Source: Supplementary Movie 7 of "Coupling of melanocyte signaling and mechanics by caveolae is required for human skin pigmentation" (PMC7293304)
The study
The authors use siRNA against caveolin-1 (Cav1), a main component of the plasma membrane invaginations called caveolae, in cultured normal human epidermal melanocytes, and examine signalling, cell shape, membrane mechanics and pigment transfer to keratinocytes.

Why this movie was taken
It is the siCav1 condition of a membrane integrity assay; a separate movie shows control siRNA cells. Melanocytes were loaded for 15 min with calcein-AM (green, a membrane-permeant dye that marks the cytoplasm), washed, then placed in medium diluted with 90% water (30 mOsm hypo-osmotic shock) containing propidium iodide (red, a DNA dye that cannot cross an intact plasma membrane). Single panel, both channels merged, 20x widefield fluorescence. Imaging began immediately after the medium change, one frame per minute for 10 min; the printed clock runs from 00:00 to 00:10 (hours:minutes). Scale bar 50 µm.

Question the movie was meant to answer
How do Cav1-depleted melanocytes, and the integrity of their plasma membrane, respond over time to hypo-osmotic shock?

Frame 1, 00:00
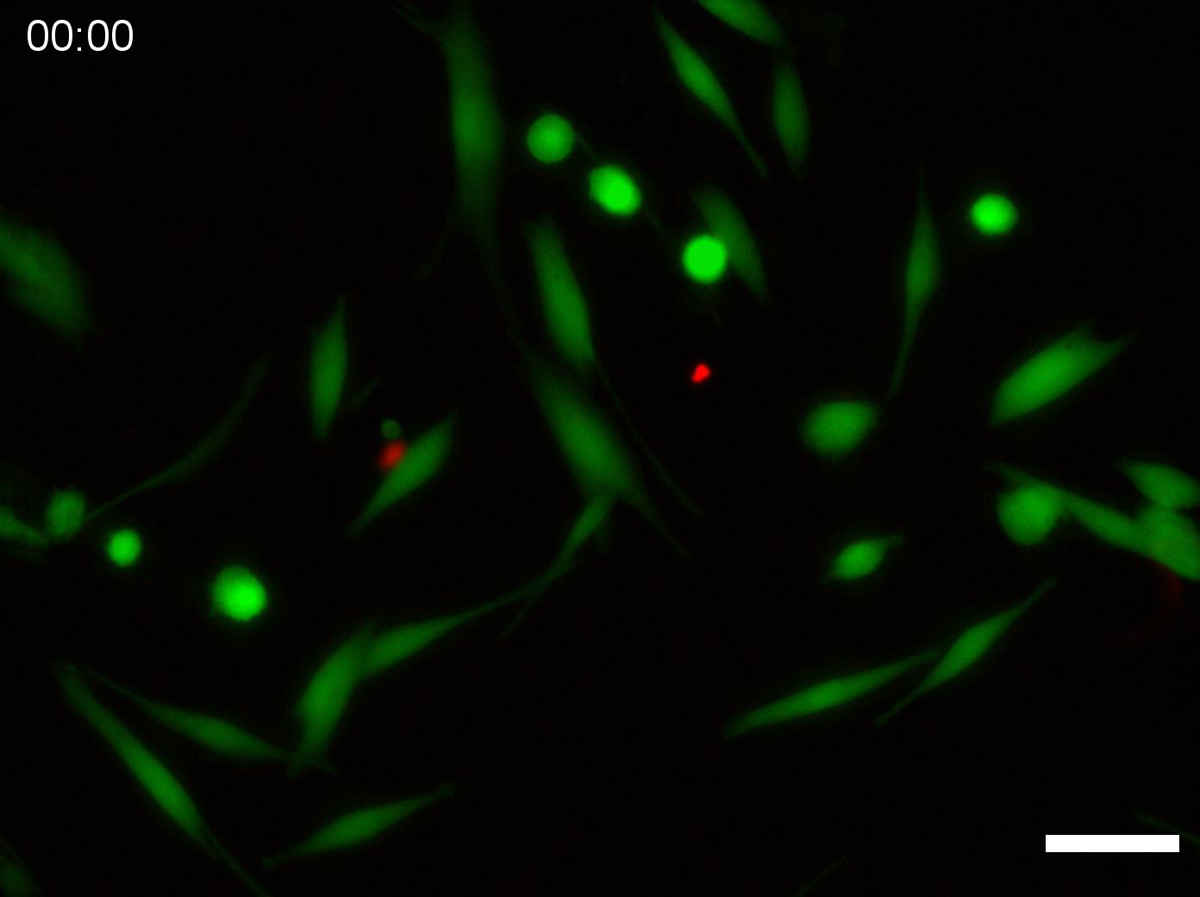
Cultured human melanocytes, depleted of caveolin-1, are beginning a severe swelling test with their plasma membranes still largely sealed. Esterases in living cells cleave calcein-AM into a charged dye that only an intact membrane retains, and calcein fills nearly every cell here, from the spindle-shaped bodies out into the thin dendrites melanocytes normally use to contact keratinocytes. Propidium iodide reports the opposite: it reaches nucleic acids only once the membrane is breached.

In 30 mOsm medium, water should enter down a steep osmotic gradient, raising volume and membrane tension. Cells can buffer this by unfolding surface folds, adding membrane and releasing ions and osmolytes. In other cell types, caveolae flatten under tension and supply extra membrane; Cav1 loss should remove that reserve, so the test is whether these cells lose calcein and admit propidium iodide.

So far, most cells remain elongated. Several are round and bright, probably because they are thicker and widefield collects light through their full depth; they may be loosely attached or already swelling, which one frame cannot separate. The few propidium iodide-positive bodies, including a small compact one without calcein, are probably cells or debris that were dead before the shock, although very early rupture cannot be excluded.

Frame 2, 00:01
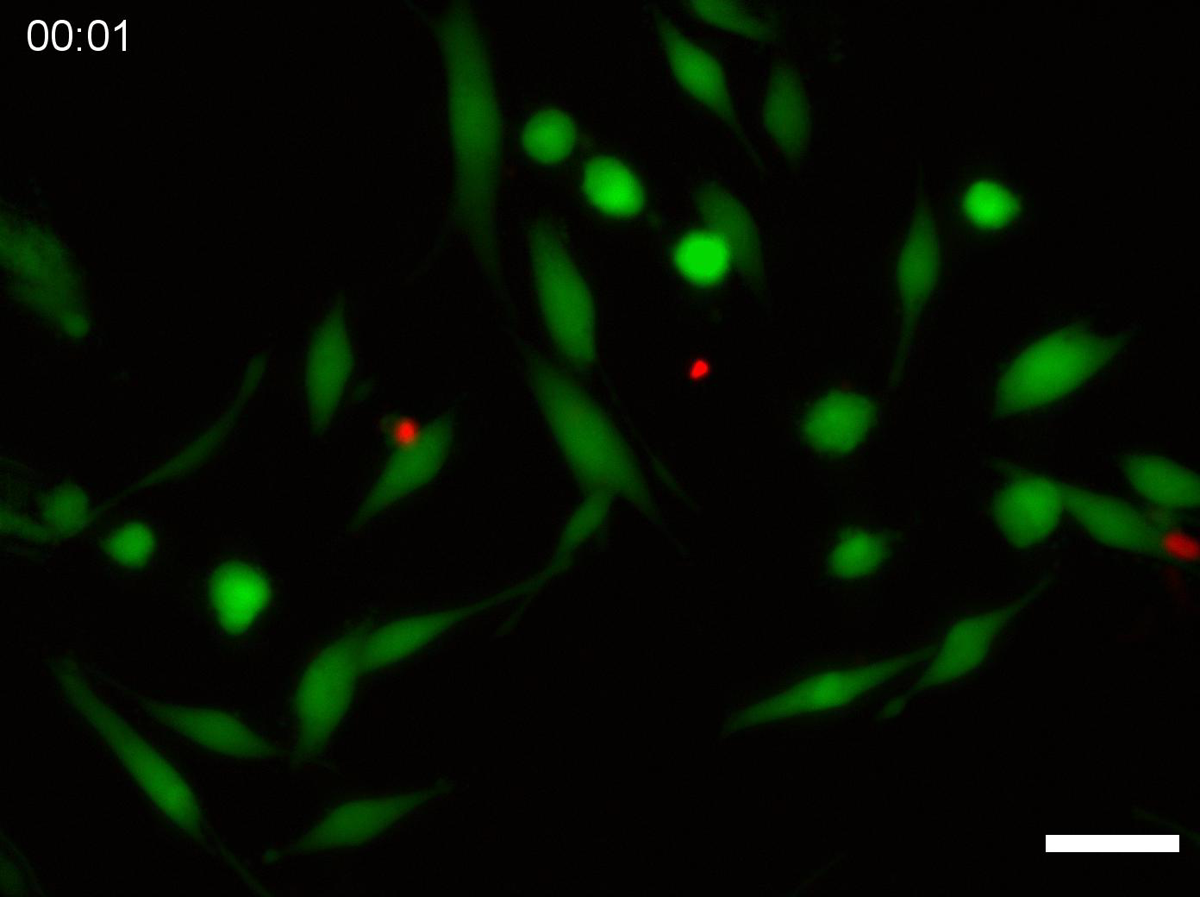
The melanocytes are taking up water, and at least one has already lost its membrane barrier. At the edge of the cluster, a cell filled with calcein a minute ago has lost nearly all of it, and a compact oval of propidium iodide, probably its nucleus, has appeared in its place. Dye loss and dye entry in the same cell point to rupture rather than gradual leakage or bleaching. No cell in the control field ruptures this early, but one event cannot show that lost caveolae were the reason.

Most neighbours still hold calcein. Their spindle bodies have widened, and rounded cells have grown by roughly a fifth in diameter, as expected if water enters faster than ions and osmolytes leave. A small tapered cell has rounded up, and some processes have thinned or gained bulbous tips, perhaps because rising tension and pressure redistribute membrane and cytoplasm toward rounder shapes. The survivors probably still have surface folds to spend. The propidium iodide-positive body beside one spindle cell has shifted, brightened and rounded into a small sphere with bleb-like companions, while the spindle keeps its calcein, so it is probably a separate dead cell swelling in its own right.

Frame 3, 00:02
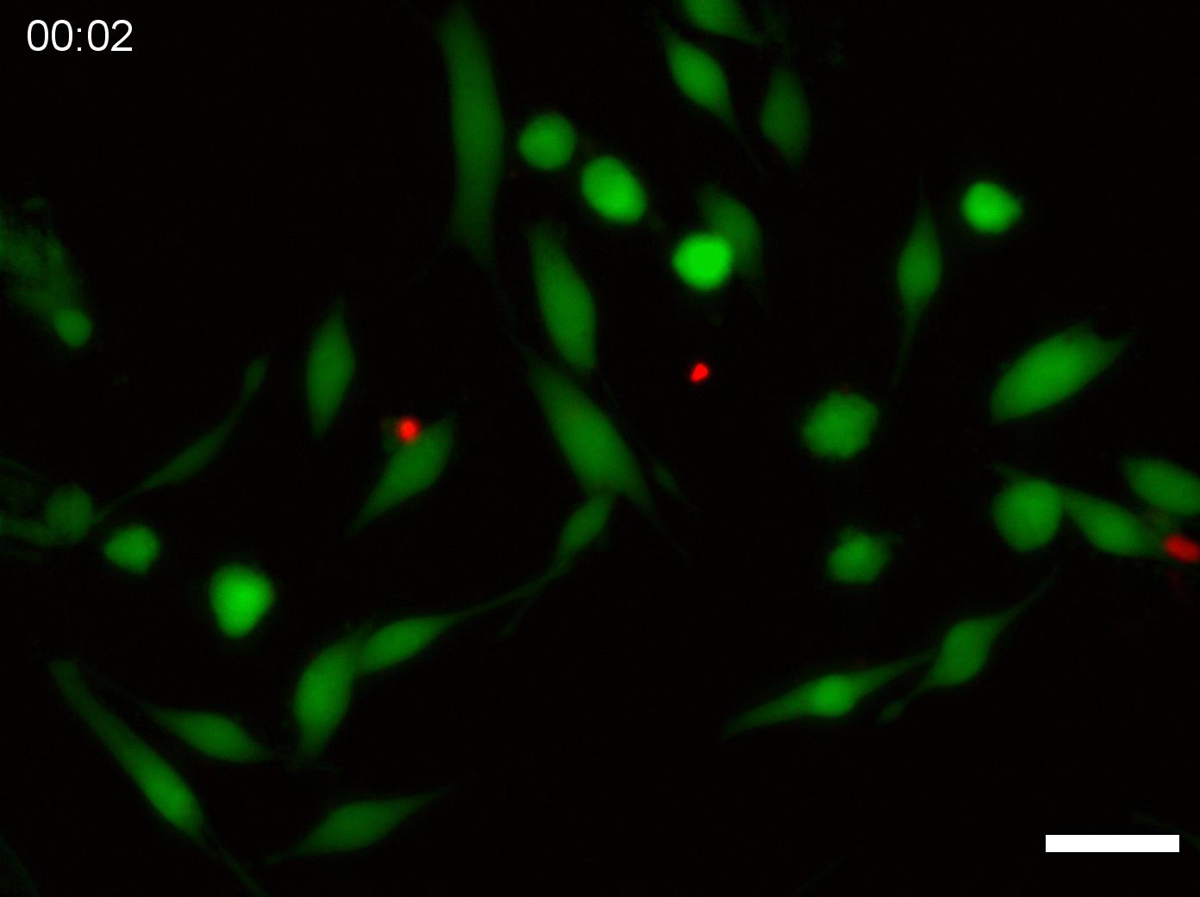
The melanocytes are still swelling, but no further cell clearly ruptures in this minute: the propidium iodide-positive bodies are the same ones as before, and nearly every other cell keeps its calcein. Water entry now shows mostly as a change of shape. In the paired spindle cells, the middle of each body bulges into a rounder profile while the processes stay narrow or fade, and another spindle cell's tail is also fainter. Pressure probably rounds the thick cell body most easily, and swelling of the nucleus, which calcein also enters, may add to the central bulge.

At the opposite edge of the field, one cell's body has become patchier while a rounded, calcein-filled swelling at its end has grown. Its total calcein does not fall and no propidium iodide-stained nucleus is visible there, so this is more likely a bleb gathering cytoplasm than dye loss. The spindle cell beside the propidium iodide-positive body also retains its calcein.

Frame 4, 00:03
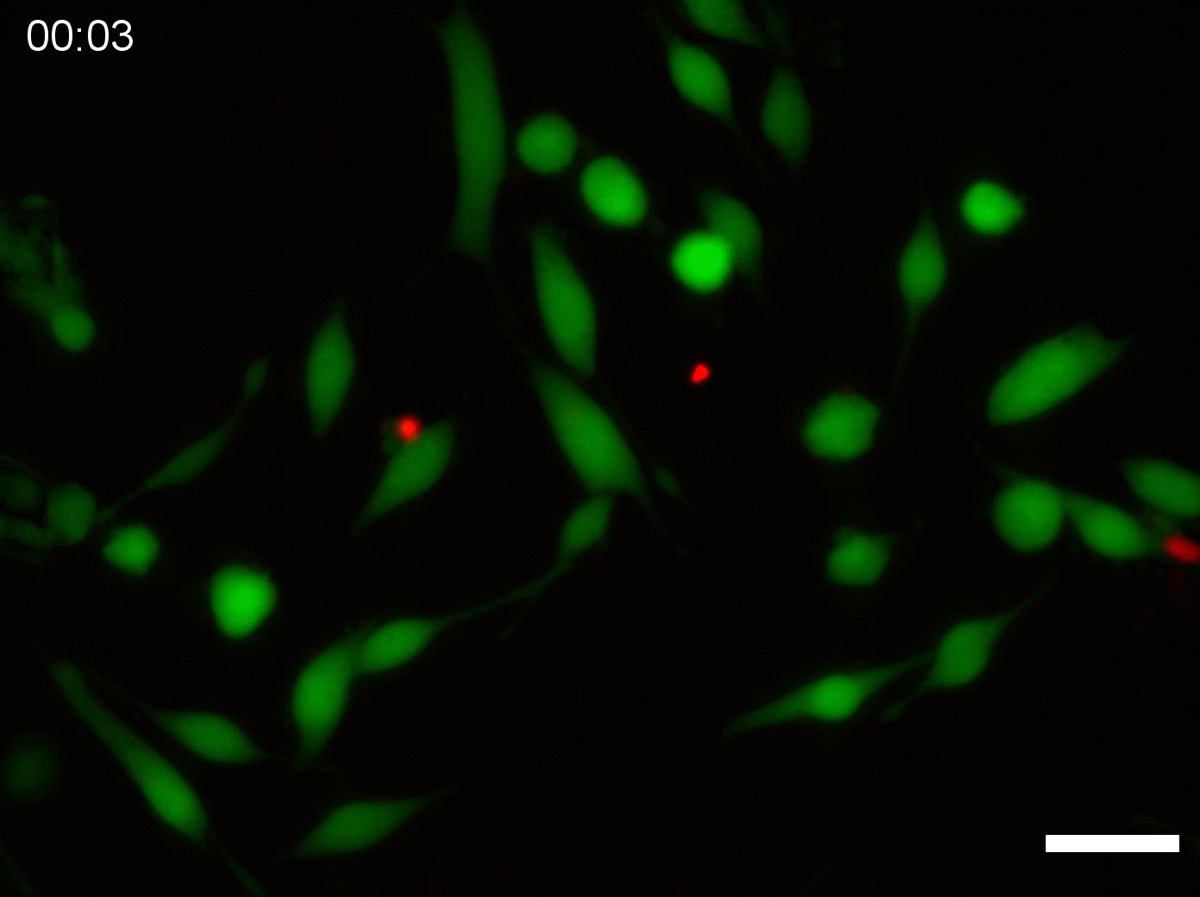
The melanocytes are still taking in water, but slowly, and their membranes are holding: no new propidium iodide-positive nucleus appears, and the cells that had calcein a minute ago still have it. Spindle bodies and some rounded cells are only slightly fuller, with smoother outlines, while the thin ends of a few processes fade further. The slower change suggests that the fastest swelling is over, perhaps because dilution of the cytoplasm and loss of ions and osmolytes are shrinking the osmotic gradient. Membrane tension could still be high, since these frames show shape and sealing rather than tension.

The patchy cell at the edge keeps its rounded calcein-filled swelling, its total calcein is steady and it still shows no stained nucleus, which favours a sealed bleb over rupture or leakage. A dim, blurred round body has appeared near the long spindle cell at the same side; it is probably a detached, calcein-retaining cell drifting in above the focal plane, not a new response of an attached cell.

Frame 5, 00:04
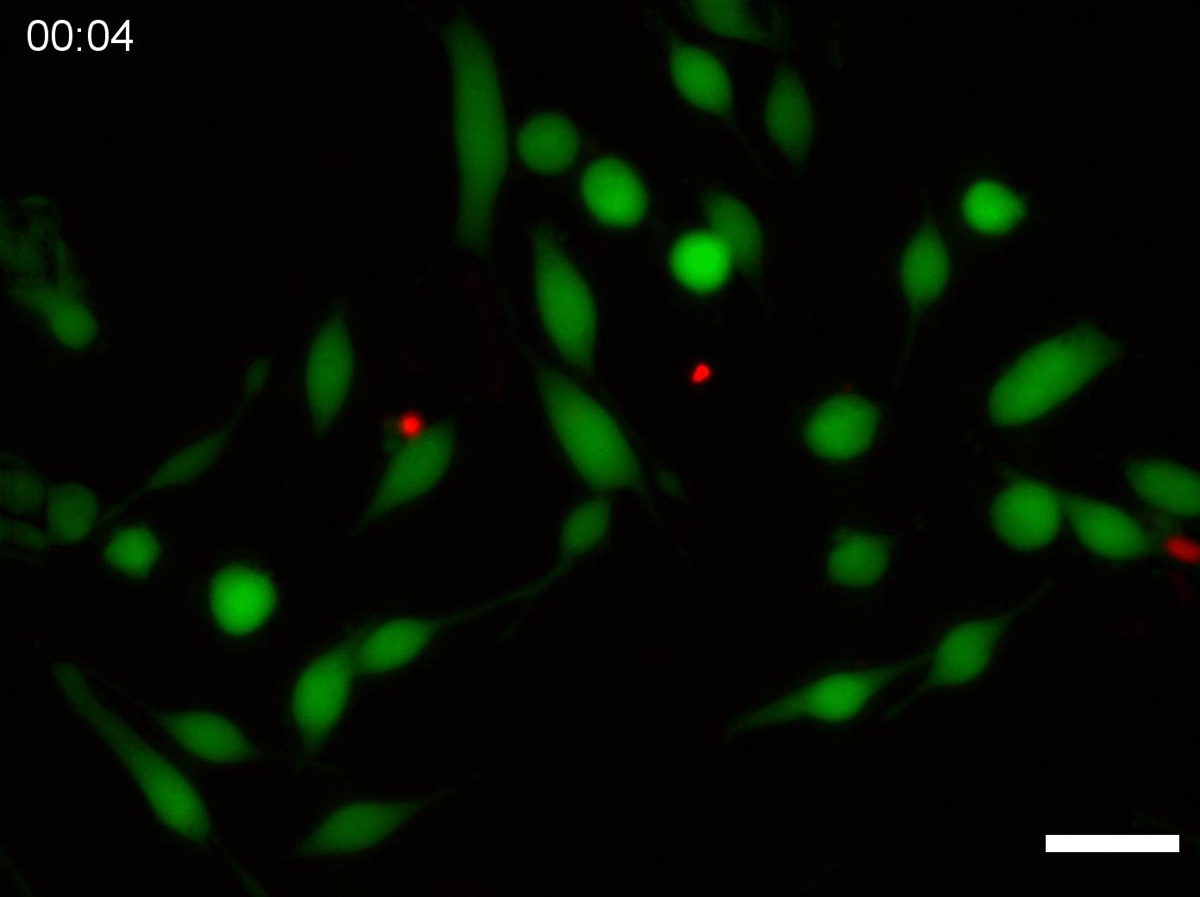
The melanocytes' membranes hold for another minute: no new propidium iodide-stained nucleus appears, and the cells that had calcein still keep it. Swelling continues slowly and now shows mainly as rounding. An angular cell near the paired spindles and several other compact cells have become smoother and closer to spheres, and the broad spindle cell's pointed end has become blunter. A sphere encloses the most volume for a given surface, so a cell can take in water by rounding before its membrane has to stretch. Rounding cannot be the only reserve: cells that were already round at the start are now about 30% wider, an apparent surface roughly 1.7 times larger. A bilayer stretches only about 3% before it breaks (PMC2788708), so they are probably unfolding surface folds or adding membrane even without Cav1.

Most round cells dim while their total calcein stays almost constant, so swelling is diluting the dye. The round cell beside the long spindle is different: its total falls by several percent, probably slow leakage, though no stained nucleus is visible. The blurred round body has gone, supporting a drifting cell rather than one that ruptured.

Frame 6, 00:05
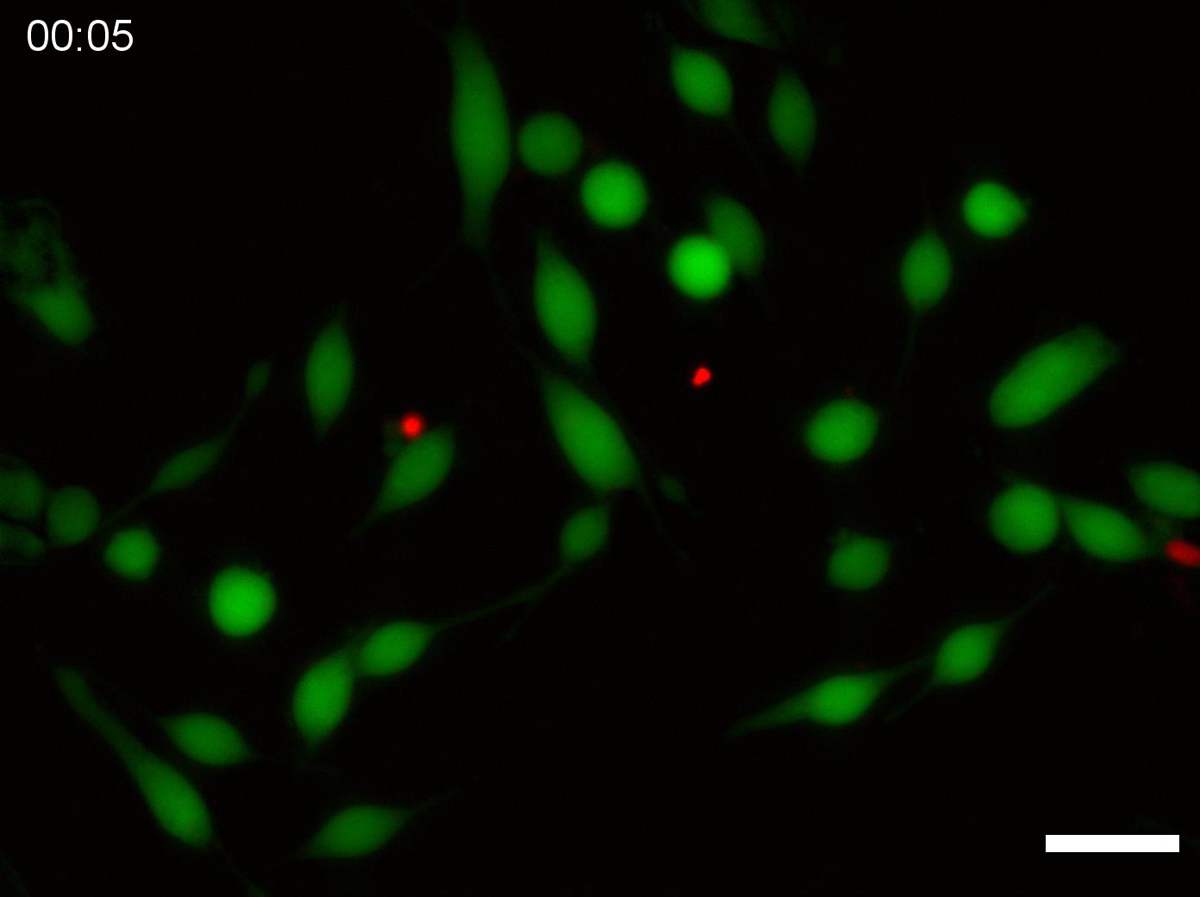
The melanocytes stay sealed for another minute, with no new propidium iodide-stained nucleus and no abrupt calcein loss, while slow swelling keeps reshaping them. The bright oval cell near the long spindle has become almost a perfect circle in outline, so it has probably used up most of the volume it can gain by rounding alone. Any further swelling there would have to draw on surface folds, added membrane or a small amount of stretch.

The long spindle cell now bulges at mid-body while its lower end narrows to a taper, and the long cell at the opposite corner shows a milder version. Cytoplasm is probably being pushed or drawn from the arms into the body, where a rounder shape costs less membrane tension, perhaps helped by weakening adhesion or cortex at the ends.

The patchy edge cell's swelling has broadened and is less distinct from the body. Its total calcein has not fallen, so this is a bulge changing shape in a sealed cell.

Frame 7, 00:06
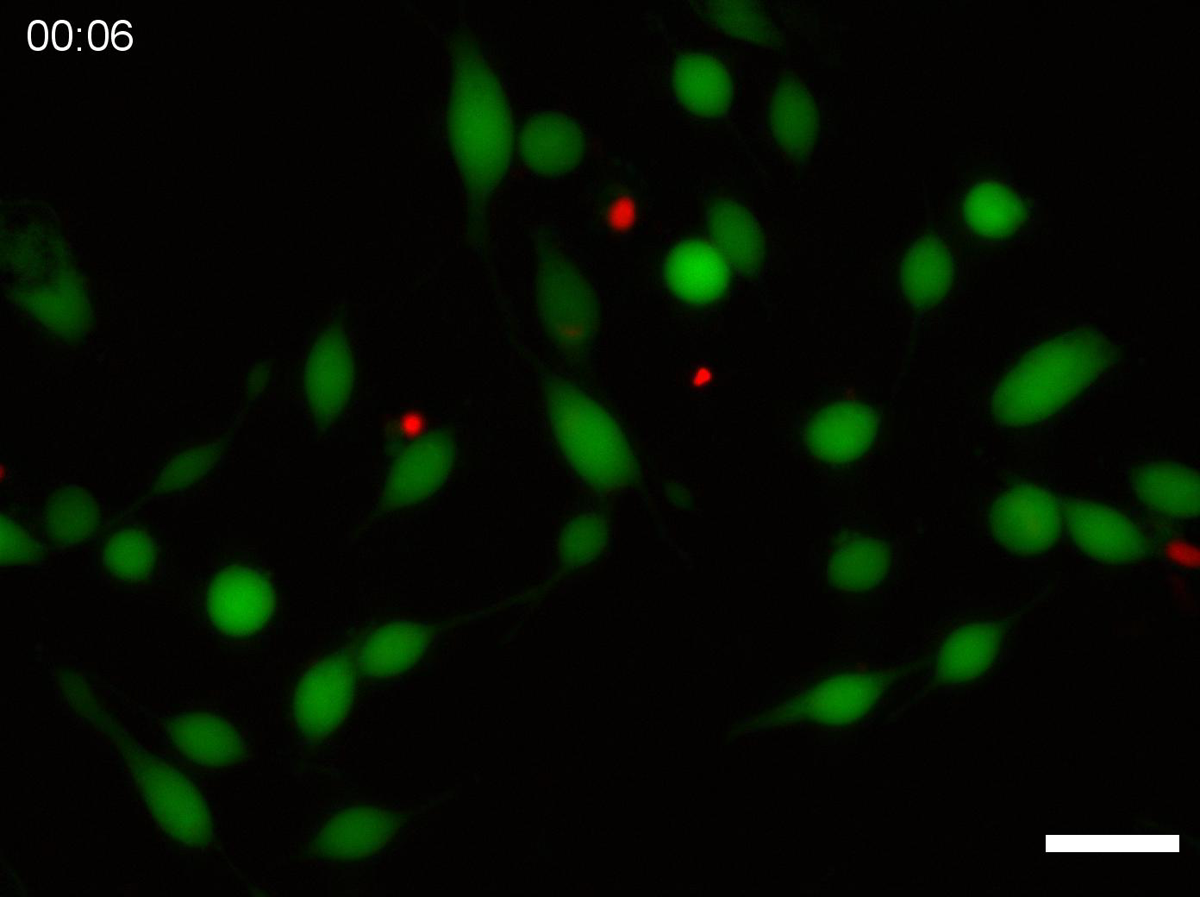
The melanocytes' plasma membranes are failing again after four quiet minutes. The bright, nearly spherical cell near the long spindle has lost its calcein within one frame, leaving a compact propidium iodide-stained nucleus: abrupt rupture. An equally round, bright neighbour remains sealed, so roundness alone does not set the breaking point.

The spindle cell below it seems caught partway through failure. Its calcein has dropped to about half while neighbours keep theirs, and a faint propidium iodide patch has appeared toward one end, perhaps where dye is first reaching nucleic acids near a breach. It still holds its outline, so dye is escaping before the cell body collapses. In the edge cluster where the first cell ruptured, a round cell still full of calcein shows a faint propidium iodide band across its middle, probably another membrane that has just begun to leak.

At the opposite edge of the field, one calcein-filled cell has vanished and a propidium iodide spot lies beside its former place, probably a third rupture, though cropping leaves this uncertain. Such delayed failures suggest that sustained tension, beyond the initial fast swelling, exhausts individual cells at different times.

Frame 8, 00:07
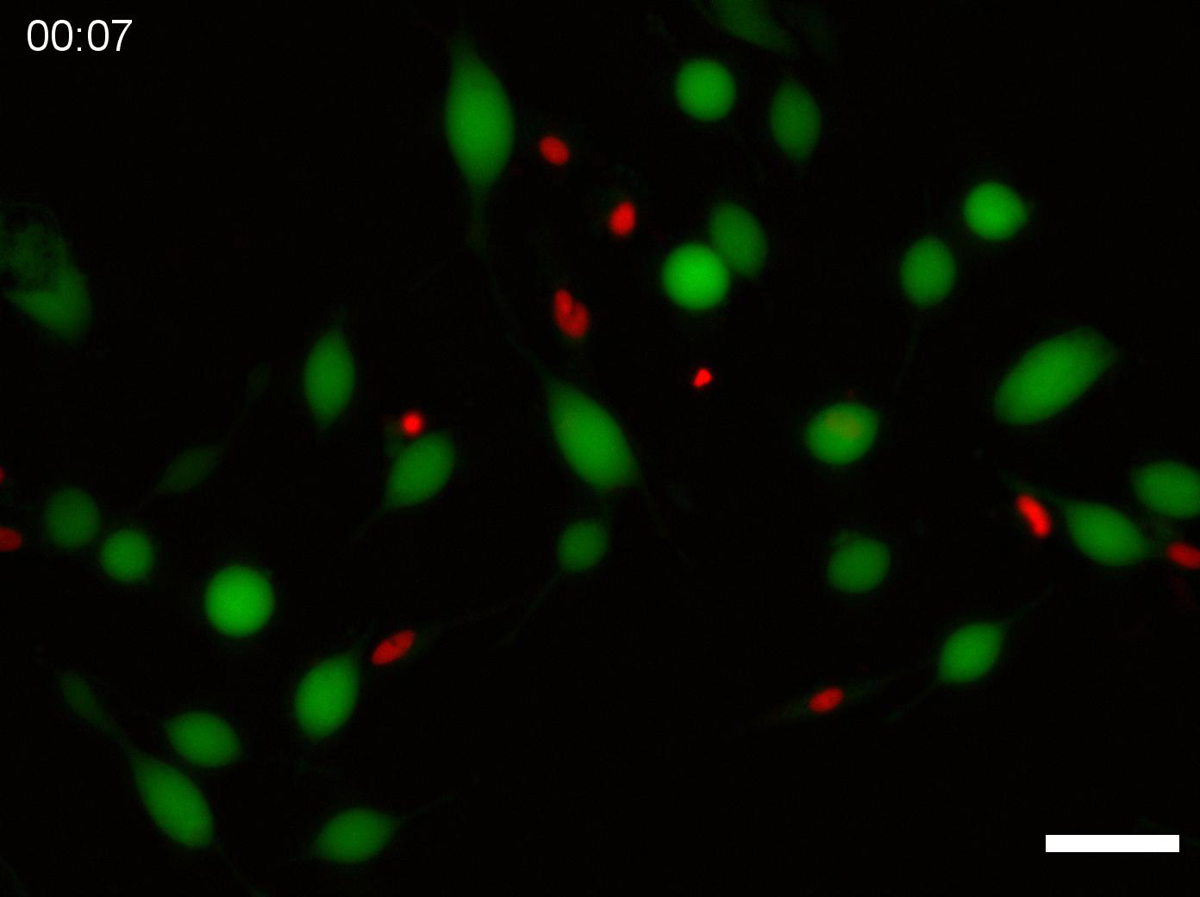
The melanocytes' membranes are now failing as a wave: six more cells end this minute with almost no calcein and a propidium iodide-stained nucleus. Among them are the spindle cell caught partway through and the round cell in the edge cluster that had a faint propidium iodide band, so dimming or a faint tint can mark real leakage about a minute before collapse. The others include the dim round cell beside the long spindle, which had been losing calcein slowly, and spindles, one of them from the pair, so rounding up is not required for rupture. Several very round, bright cells remain sealed; adhesion, cortical support and membrane supply probably help set each cell's limit.

One oval cell still full of calcein now has a faint propidium iodide patch inside its outline, perhaps a small breach before wholesale dye loss. A thin spindle near the opposite edge has dimmed sharply without a stained nucleus, and the bulb at its tip has dimmed with it, suggesting leakage from one shared cytoplasm. The clustering in time suggests many cells reach their limits after similar exposure. No cell in the control field has ruptured by this time, which fits a missing caveolar reserve, although these are single fields.

